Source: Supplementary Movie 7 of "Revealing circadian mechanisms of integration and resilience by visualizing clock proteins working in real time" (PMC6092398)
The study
The authors use high-speed atomic force microscopy (HS-AFM) to watch single purified clock proteins from Synechococcus elongatus in buffer. KaiC forms a hexamer with two stacked rings, CI (N-terminal) and CII (C-terminal). It hydrolyses ATP and is phosphorylated at S431 and T432. Another protein, KaiA, stimulates its phosphorylation.

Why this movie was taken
It is one of a set of KaiC-only recordings, without KaiA, made in 2 mM Mg-ATP with different phospho-forms. Here the protein is KaiC-AA, a mutant mimicking the unphosphorylated form (S/T). "KaiCI" in the label means the CI end faces up towards the probe; in this study that orientation is obtained on bare mica. There is no fluorescence: the image is surface topography, with brighter colour meaning higher. Single panel, 1 frame per second; the printed clock runs from 0 to 219 s. Scale bar 3 nm. A title label covers the opening frame.

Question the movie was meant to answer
In the presence of ATP, what do the shape and subunit arrangement of the KaiC hexamer, seen from the CI side, do over time?

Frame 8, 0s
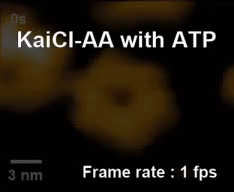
KaiC is the enzyme at the core of the cyanobacterial clock: six subunits, each with two ATPase domains, stack as a CI ring on a CII ring. ATP sits between neighbouring subunits and helps hold the hexamer together. CI hydrolyses ATP very slowly and is where KaiB binds later in the cycle; CII carries S431 and T432, whose phosphorylation KaiA promotes through CII's C-terminal tails. In the AA mutant neither site can be phosphorylated, so the protein is held in a mimic of the unphosphorylated state. With CII presumably facing the mica, the probe touches the CI face, testing whether that ring stays closed and symmetric in ATP or opens, distorts or loses subunits.

At the start the central hexamer is assembled: its subunits form a continuous, angular ring about 10 nm across around a shallow central pore, with no gap. The six subunits are not separately resolved, and the dimming title limits height comparison. A neighbouring particle also has a pore and carries a taller region, possibly another protein on or against it. In bulk, the CI ring of KaiC-AA uses only about 19 ATP per subunit per day (PMC11957059), so the whole hexamer has roughly a one-in-four chance of even one CI hydrolysis in 219 s; the movie therefore mostly tests the stability of the ATP-bound assembly.

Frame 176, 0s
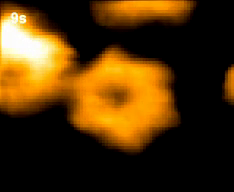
Over these first 9 s the KaiC-AA hexamer holds together: the CI ring stays closed around its pore, and no subunit leaves or gap opens. With the title gone, six blunt corners can be followed around the rim, one facing the taller neighbour. They fit one subunit each, refining the earlier note that subunits were unresolved, although the boundaries between them still are. The corners keep their orientation, so the hexamer is not turning on the mica; its small shifts are shared with neighbouring particles and are stage drift.

Parts of the CI face briefly stand higher around 7 s and are level again by 9 s, and the pore outline varies just as irregularly. This could be slight domain movement or probe noise. At the bulk rate, a hexamer has only about a one-in-a-hundred chance of hydrolysing an ATP in 9 s, so catalysis is an unlikely cause. Bound ATP is probably keeping the subunit interfaces closed, but only a nucleotide-free comparison would show that.

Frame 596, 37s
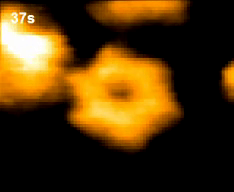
The KaiC-AA hexamer keeps its six-subunit ring closed through 37 s: every corner persists in the same orientation, and the pore remains enclosed while its outline flickers. The corner facing the taller neighbour looks sharper at 37 s, mainly because that contact has thinned. The contact varies throughout, with a strong bridge at 32 s, so this is not progressive separation or evidence of specific binding. The hexamer stays assembled either way.

The neighbour's taller part changes shape repeatedly and its pore is no longer clear, which fits a loosely held protein on or against it, though probe contact could move it too.

On the hexamer, the inner rim near the corner pointing away from the upper particle is often slightly higher. Its recurrence in one place makes pure random noise less likely than I suggested; slight tilt on the mica or unequal subunit heights could explain it. Stable, ATP-bound interfaces probably underlie the persistence, but no catalytic step can be identified here.

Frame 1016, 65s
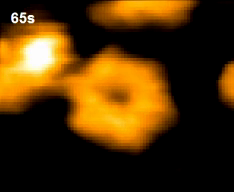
The KaiC-AA hexamer stays assembled through another 28 s: its six corners keep their places and the CI ring encloses the pore in every view, with no subunit lost and no stable opening. The slightly higher inner rim keeps its preferred place, on the side facing away from the upper particle and toward the neighbour: that arc is the highest in about 24 of the 28 s. Its strength flickers, faint at 46 and 65 s and stronger at 47, 50 and 56 s, and it gives way briefly to other parts of the ring around 58-60 s. A slight tilt on the mica or unequal subunit heights therefore remain good explanations for the average, while the second-to-second flicker could be small domain motions or probe noise.

The neighbouring particle does rearrange. Until 54 s its tall part is a ridge running away from the hexamer; within one second, by 55 s, it stands closer to the hexamer, and by 65 s it is a compact peak. Broken scan lines at 55 s suggest movement while the probe was passing, as expected of a loosely held protein or one pushed by the probe. The contact with the hexamer is stronger again at 65 s, yet the ring does not visibly open in response.

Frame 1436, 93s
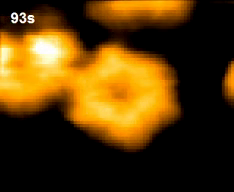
The KaiC-AA hexamer stays assembled for another 28 s: all six corners remain, and the CI ring closes around its pore without losing a subunit. The pore looks shallow at 79 s, distinct again at 83 s and shallow at 93 s, so it is not progressively closing. From 84 s the hexamer's face reads slightly higher than before, most of all at 89 s, and the extra height lies mainly on the arc facing away from the upper particle, the one already favoured. The upper particle does not rise with it, so a change shared by the whole image is unlikely; a small tilt, CI domain motion or changed probe contact could produce it. At the bulk rate, the chance of even one CI hydrolysis in this hexamer by now is only about one in ten.

The neighbour's tall part remains mobile. Breaks along scan lines at 74 s suggest it shifts under the probe; by 93 s a second high region stands across a shallow depression. That fits loosely held material on another ring, though its identity is unknown. The contact with the hexamer broadens from 83 s, yet the hexamer's subunit interfaces hold.

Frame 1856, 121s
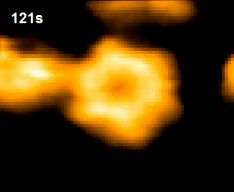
The neighbour loses the tall part that had been moving on or against it, while the KaiC-AA hexamer stays whole. The tall part is still a large peak at 114 s and is streaked at 115 s, which suggests it is shifting under the probe. One second later it has gone from that site, leaving a lower body and a high patch farther from the hexamer, which has also shrunk by 121 s. The material probably detached, slid out of view or was carried off by the probe, supporting loose attachment over a stable complex.

The hexamer keeps all six corners and an enclosed pore, so its integrity does not depend on that material. In the same second the whole hexamer, rim and pore together, begins to read higher and stays so through 121 s, when the raised inner rim is nearly continuous. At 116 s a faint link also fills the gap between the upper particle and the CI corner facing it, and the edges of the other particles broaden. Changes in several separate particles at once point first to the probe or the height reference, perhaps a tip that picked up protein; a real CI shift could add to the hexamer's rise but cannot be separated from it. The neighbour's broad contact persists without opening a subunit interface.

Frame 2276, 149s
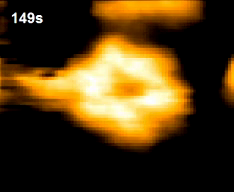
The neighbouring particle comes apart or becomes too mobile to image, while the KaiC-AA hexamer stays assembled. A tall peak stands on the neighbour's far side at 125 s, is gone at 130 s and is back, larger, at 139 s. I was therefore too quick to suggest the tall material had left by 116-121 s; it, or similar material, could still return. By 144 s the neighbour is low and cut off along a scan line, and by 149 s only a streaked wedge touches the hexamer. This suggests weakly held protein moving faster than the scan, perhaps pushed by the probe.

On the hexamer, the raised part of the CI face changes sides. At 124-125 s, as the neighbour's contact thins, the stretch facing the neighbour stands highest; from 129 to 133 s the opposite side does, beside a deeper notch between two corners at 130 s. The notch never reaches the pore and soon shallows, so no interface opens. The face reads higher still at 125 and 148-149 s but not at 144 s, when the neighbour is also low, so height levelling alone explains this poorly; domain motion or changing probe contact remain possible. The face does not fall back to its level before 116 s.

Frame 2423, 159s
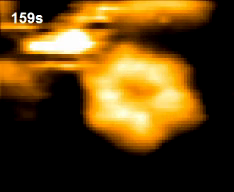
The KaiC-AA hexamer stays assembled while the loose material beside it comes and goes within a second or two. The low wedge of material bridges to the ring until 152 s and thins at 153 s; it is a tall compact mass at 154 s, tall broken streaks reaching the ring at 155 s, and nearly gone at 157 s. At 158 s streaked material lies over the hexamer's side between the neighbour and the upper particle, masking two corners, and by 159 s it has moved off as a tall, sharply cut-off patch between the hexamer and the upper particle. Protein moving faster than the scan, probably nudged by the probe, fits this better than stepwise subunit loss, though its identity is unknown.

With the broad contact mostly gone at 153 and 157 s, the hexamer's side is exposed and intact, and the corners masked at 158 s are back by 161 s, so its closure does not require that contact. The corners that can be seen keep their orientation and the pore stays enclosed.

The CI face reads highest at 152-153 and 156-157 s but lower at 155 and 159 s, when tall material is present. I dismissed height levelling too readily; it probably contributes, so these swings are weak evidence of domain motion.

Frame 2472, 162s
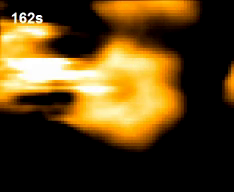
Loose protein beside the KaiC-AA hexamer strikes its CI rim again between 161 and 162 s, as it did at 155 and 158 s, this time from the neighbour's side and almost to the pore. At 160 s broken streaks run from near the upper particle onto the corner facing it, and at 161 s the material is a tall patch just off the ring, whose six corners and enclosed pore are all clear. One second later a larger tall mass fills the neighbour's site and streaks cross the near rim. The streaks are confined to a few scan lines, so material moving under the probe, or dragged by it, fits better than a CI subunit rising.

The covered stretch hides one corner and part of the rim, so the ring's closure there cannot be checked at 162 s. The rest of the hexamer remains continuous, with one formerly pointed corner on the far side now blunter, within the earlier flicker. Whether the material binds CI or merely collides with it is unknown; the subunit interfaces probably still hold.

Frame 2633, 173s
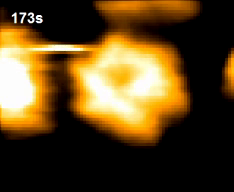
The loose protein withdraws from the CI rim, and the KaiC-AA hexamer is intact beneath it. At 163 s tall material still covers the near rim, but by 165 s only a thin bridge remains and all six corners and the closed ring are visible. The part that could not be checked at 162 s therefore kept its subunits, and the contact was brief and reversible, as expected of a collision or weak attachment.

The neighbour then settles into a compact peak from 167 to 171 s and stands clearer of the hexamer at 173 s, although one streak between them shows that something still moves under the probe.

At 173 s the CI face rises unevenly: two stretches flanking the pore stand highest, beside a deeper outer notch that does not reach the pore. Tall material is still present, so height levelling explains this rise less well than earlier swings. Unequal CI domain motion is possible, but a single view cannot exclude changed probe contact.

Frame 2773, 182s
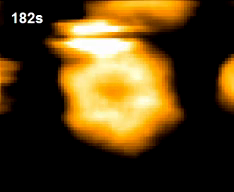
The loose protein abruptly leaves the neighbour's site, and the KaiC-AA hexamer stays assembled through it. Until 180 s the material keeps rearranging as a tall, changing mass, sometimes bridging to the ring. By 182 s only low fragments remain at that site, while tall streaks lie over the CI corner facing the upper particle. The streaks are split by a gap between scan lines, so the same or similar material has probably jumped there and is still moving under the probe, which may be dragging it.

The side of the hexamer that faced the neighbour is now exposed and continuous, so closure again does not depend on that contact. The covered corner cannot be checked, but the others keep their orientation.

The uneven rise at 173 s is largely level by 175 s, but the CI face does not settle at once. At 176 s the stretch facing away from the upper particle and toward the neighbour stands high, and at 177 s that part is low and the central depression spreads off-centre. By 180 s six corners surround a centred pore. These one-second changes could be reversible CI motion or altered probe contact, but not a lasting conformational switch.

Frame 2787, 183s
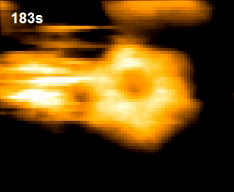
The loose protein swings back to the neighbour's site within about one second, and the KaiC-AA hexamer stays assembled. At 182 s tall streaks covered the CI corner facing the upper particle; at 183 s that corner is uncovered and intact, so their contact was again brief and reversible. A broad, tall mass now joins the opposite-facing neighbour side of the ring, where there was a clear gap. Stage drift moved all the particles together, but cannot by itself fill that gap. The mass is cut into streaks along many scan lines, so it is probably still moving under the probe, which may be dragging it.

A small depression lies between the mass and the ring. It could be a gap between two proteins or the pore of a neighbouring ring; one view cannot tell.

The contact hides the hexamer's outer edge on that side, but the CI ring around its pore is continuous. The pore looks rounder and clearer, within earlier flicker, so no opening or lasting CI rearrangement is shown.

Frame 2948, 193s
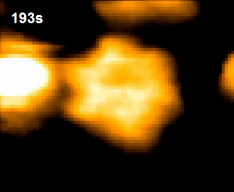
The loose protein beside the KaiC-AA hexamer alternates between a compact mass and fast-moving streaks before ending compact, and the hexamer stays assembled throughout. It is a tall mass at 184 s, lower at 185 s, tall streaks at 187 s and low again at 188 s; it rebuilds by 190 s. At 191 s a bright streak crosses the CI corner facing the upper particle, and one second later the protein is a rounded peak and that corner is uncovered and intact, so this contact too was brief. The sharp cut across scan lines at 193 s suggests the protein still shifts under the probe. The depression I could not interpret at 183 s becomes a gap open to the outside by 188 s, so a space between two proteins fits better than a second ring's pore.

The CI corner facing the upper particle stands high at 185-186 s and lower by 188 s, while from about 186 to 191 s the stretch on the opposite side is the highest. This could be domain motion, residual loose protein, a slight tilt or altered probe contact. The six corners keep their orientation, and the pore is shallow again at 193 s, so no subunit interface visibly opens.

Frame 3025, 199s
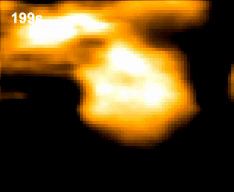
The CI face of the KaiC-AA hexamer changes shape for several seconds while the loose protein beside it breaks up and jumps; the hexamer stays assembled. The CI stretch farthest from the neighbour rises abruptly at 194 s, and through 198 s a raised band lies across the half of the ring facing away from the upper particle. The central depression shifts about 1 nm toward the upper particle, so the usual pore centre reads nearly as high as the rim, and from 195 s the corner farthest from the upper particle is blunted. By 199 s, when tall protein bridges the upper particle and the hexamer, the pore is almost filled. Levelling along scan lines explains this poorly, because tall material shares many of those lines until 197 s. CI domains may have rearranged together, or a stray protein may have settled over the pore and that corner, as the streak at 194 s suggests; changed probe contact is also possible.

The loose protein's peak pulls back from the ring by 195 s, reaches toward it as a forked mass at 196 s and breaks into streaks at 198 s; by 199 s its site is nearly empty. Its settling by 192 s was therefore only a pause, and weak attachment with probe dragging still fits. The bridge obscures the rim facing it, but the visible ring stays continuous.

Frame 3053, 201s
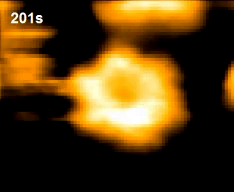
The KaiC-AA hexamer regains its centred pore as the loose protein breaks up and pulls back, uncovering an intact CI ring. The tall mass that bridged to the upper particle at 199 s is down to low, broken fragments by 200 s. By 201 s only streaked material remains at the neighbour's side, with a thin link to one corner. The rim hidden at 199 s is continuous, so that contact was again brief and displaced no subunit.

The CI face also changes within a second. At 199-200 s three high patches surround a small, nearly filled pore; at 201 s the ring encloses a broad, distinct pore back in its usual place, and the corner farthest from the upper particle, blunt since 195 s, begins to stand out again. The stretch on that side is now highest. The distortion that began at 193-194 s was therefore reversible and lasted about seven seconds. CI domains may have shifted around closed interfaces, or loose protein may have lain over the centre and left; the loose protein's retreat in the same second keeps the second reading open. Changed probe contact is also possible, and no catalytic step can be inferred.

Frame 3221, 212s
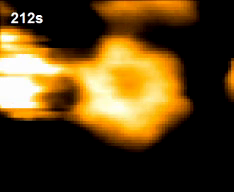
The KaiC-AA hexamer stays assembled while its high CI regions keep moving around the ring, mostly with loose protein visibly off its face. The stretch facing away from the upper particle stands highest at 201 s, but the side facing that particle does at 202 s and again at 208 s. By 210 s a stretch on the neighbour's side is highest and the pore is broad; both persist more weakly at 212 s. This weakens my suggestion that protein lying over the ring caused the changes, and fits small reversible CI motions, though changing probe contact remains possible. The lower face at 206 s coincides with the tallest neighbouring mass, so height levelling probably contributes there.

The loose protein rebuilds a tall mass by 206 s, splits by 208 s and at 212 s reaches the ring through two bridges around a depression, resembling the gap at 183 s. Streaks still indicate movement under the probe. All six corners keep their orientation; no interface visibly opens.

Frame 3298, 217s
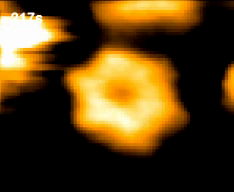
The loose protein lets go of the KaiC-AA hexamer, and the CI ring it had touched is intact. The two bridges at 212 s shrink to a faint link at 213 s and a clear gap from 214 to 216 s, with only a trace of contact at 217 s. All six corners stand out on the exposed ring, so the contact was again reversible and removed no subunit. The loose protein remains streaked and mobile.

The CI face is less restless than I described: the stretch between the neighbour's side and the side away from the upper particle has been the highest or among the highest since about 209 s, and stands out most at 214-216 s. It is also the side that was most often high early in the movie, so a slight tilt or unequal subunit heights could explain the preference, with a CI conformation lasting some seconds as an alternative. The tall material is lowest at 214-215 s, so height levelling probably exaggerates the rise there.

The pore, partly filled at 214 s, is distinct again by 217 s. With roughly a one-in-four chance of any CI hydrolysis so far, the movie mainly shows a closed, stable, subtly flexible ATP-bound hexamer.

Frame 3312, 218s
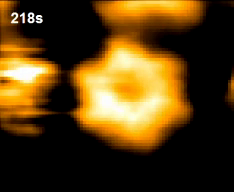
The loose protein collapses and spreads out beside the KaiC-AA hexamer within one second, while the hexamer stays assembled. At 217 s the protein is a tall mass well off the ring; at 218 s only a small peak remains, with lower streaked material reaching farther along the ring's side. Two hair-thin links, each only a scan line or so wide, look more like material flicking under the probe than binding.

The six corners and enclosed pore persist. The CI stretch that has been high since about 209 s is higher still, and the rise extends around the inner rim on the side away from the upper particle. Loose material now shares more of its scan lines, so line-by-line levelling should lower it rather than raise it. Levelling across the whole image, or changed probe contact, could still contribute, so a CI arrangement lasting several seconds is possible, as is a small change in the hexamer's tilt. The corner facing the upper particle is also sharper, within earlier flicker. No subunit interface opens, so any such motion occurs within a closed, ATP-bound ring.

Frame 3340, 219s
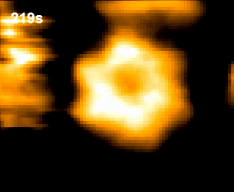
The KaiC-AA hexamer ends the recording assembled, with six corners and a CI ring closed around a rounder, clearer pore. The rise on its face spreads: the stretch high since about 209 s is broader and taller, and the corner facing the upper particle now stands high too, so no single subunit is fixed as the raised one. The upper particle does not rise with it, which argues against a simple whole-image levelling effect and makes small CI domain motion somewhat more plausible, though changed probe contact could still do this.

The loose protein draws back from the ring. Its peak shrinks, the upper link disappears and the lower one is barely visible, while streaks spread along its own site, as expected of weakly held, probe-disturbed material.

Over 219 s no subunit is seen to leave and no lasting gap opens. The unphosphorylated mimic therefore keeps a stable, slightly flexible ring in ATP. Other work found KaiC monomeric without ATP (PMC3823767), so bound nucleotide is probably what holds it closed, but this movie has no nucleotide-free comparison to show it.

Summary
KaiC stacks six subunits into CI and CII rings, with ATP at the subunit interfaces. Phosphorylation of CII tracks the clock's phase, while slow CI hydrolysis helps set its pace. The AA mutant mimics the unphosphorylated state.

The central hexamer stayed assembled from 0 to 219 s and did not rotate. Its corners kept their places, except when loose protein briefly hid part of the rim (158-160, 162-163, 182, 191 and 199 s), after which the region reappeared intact, and at 195-200 s, when one corner was blunted. The CI face was not static. One arc, facing away from the upper particle, was most often the highest early on and again from 209 s. From 193 to 200 s the central depression shifted about 1 nm and nearly filled, then recovered at 201 s.

The neighbour behaved differently. It had a pore at 0 s, lost its tall part between 115 and 116 s and became streaked, mobile protein by 149 s, probably weakly attached and pushed by the probe. From 116 s the hexamer also read higher until the end, while edges of other particles broadened, so a changed probe or height reference limits comparison across that time.

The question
In ATP, KaiC-AA seen from the CI side keeps a closed, six-subunit ring: no subunit is seen to leave and no lasting gap opens. This fits bulk work, in which no subunit exchange was detected for KaiC-AA (PMC11957059). The pore's apparent depth and outline fluctuate, with one reversible distortion near 193-200 s. Raised regions move but favour one side.

The movie answers clearly for overall shape and arrangement in this one hexamer, but only partly for subunit motion, because individual boundaries are unresolved. The CI-up orientation comes from the label. In the paper's faster KaiC-AA recording (Supplementary Movie 8), another hexamer stays assembled with a flickering pore. Without a nucleotide-free control or comparison with other phospho-forms, this movie cannot show that ATP or the unphosphorylated state causes the stability, although other work found KaiC monomeric without ATP (PMC3823767).

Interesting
First, the pore shifted and nearly filled at 193-200 s while one corner blunted, then all recovered. CI domains may have rearranged together, or a loose protein may have sat on the ring; the second is favoured by the mobile material nearby. Confidence in the change is high, in its cause low. Raised CI patches at other times may be domain motion, tilt or probe contact; in the faster recording a patch came and went within about a second with no tall neighbour in view, so loose protein nearby is not required. Compare height traces across many hexamers at several probe forces, with levelling on bare mica, and in a CI ATPase-dead mutant; at roughly a one-in-four chance of any CI hydrolysis in 219 s, hydrolysis is too rare to drive each change.

Second, the neighbour lost its form while the central ring survived. It may have been a damaged hexamer, one carrying loose protein, or one poorly anchored to mica. I am confident about the difference, but not its cause. Wider fields, lower force and varied ATP would help separate probe damage from disassembly.

Third, a faint link between the upper particle and the facing CI corner appears at 116 s and lasts to the end. It starts in the same second as the neighbour's loss and the broadening of other particles, so a blunted or contaminated probe, or a shifted height reference, is more likely than new binding. Confidence in real contact is very low. Test with sharper probes and by re-imaging the same pair after changing the tip.

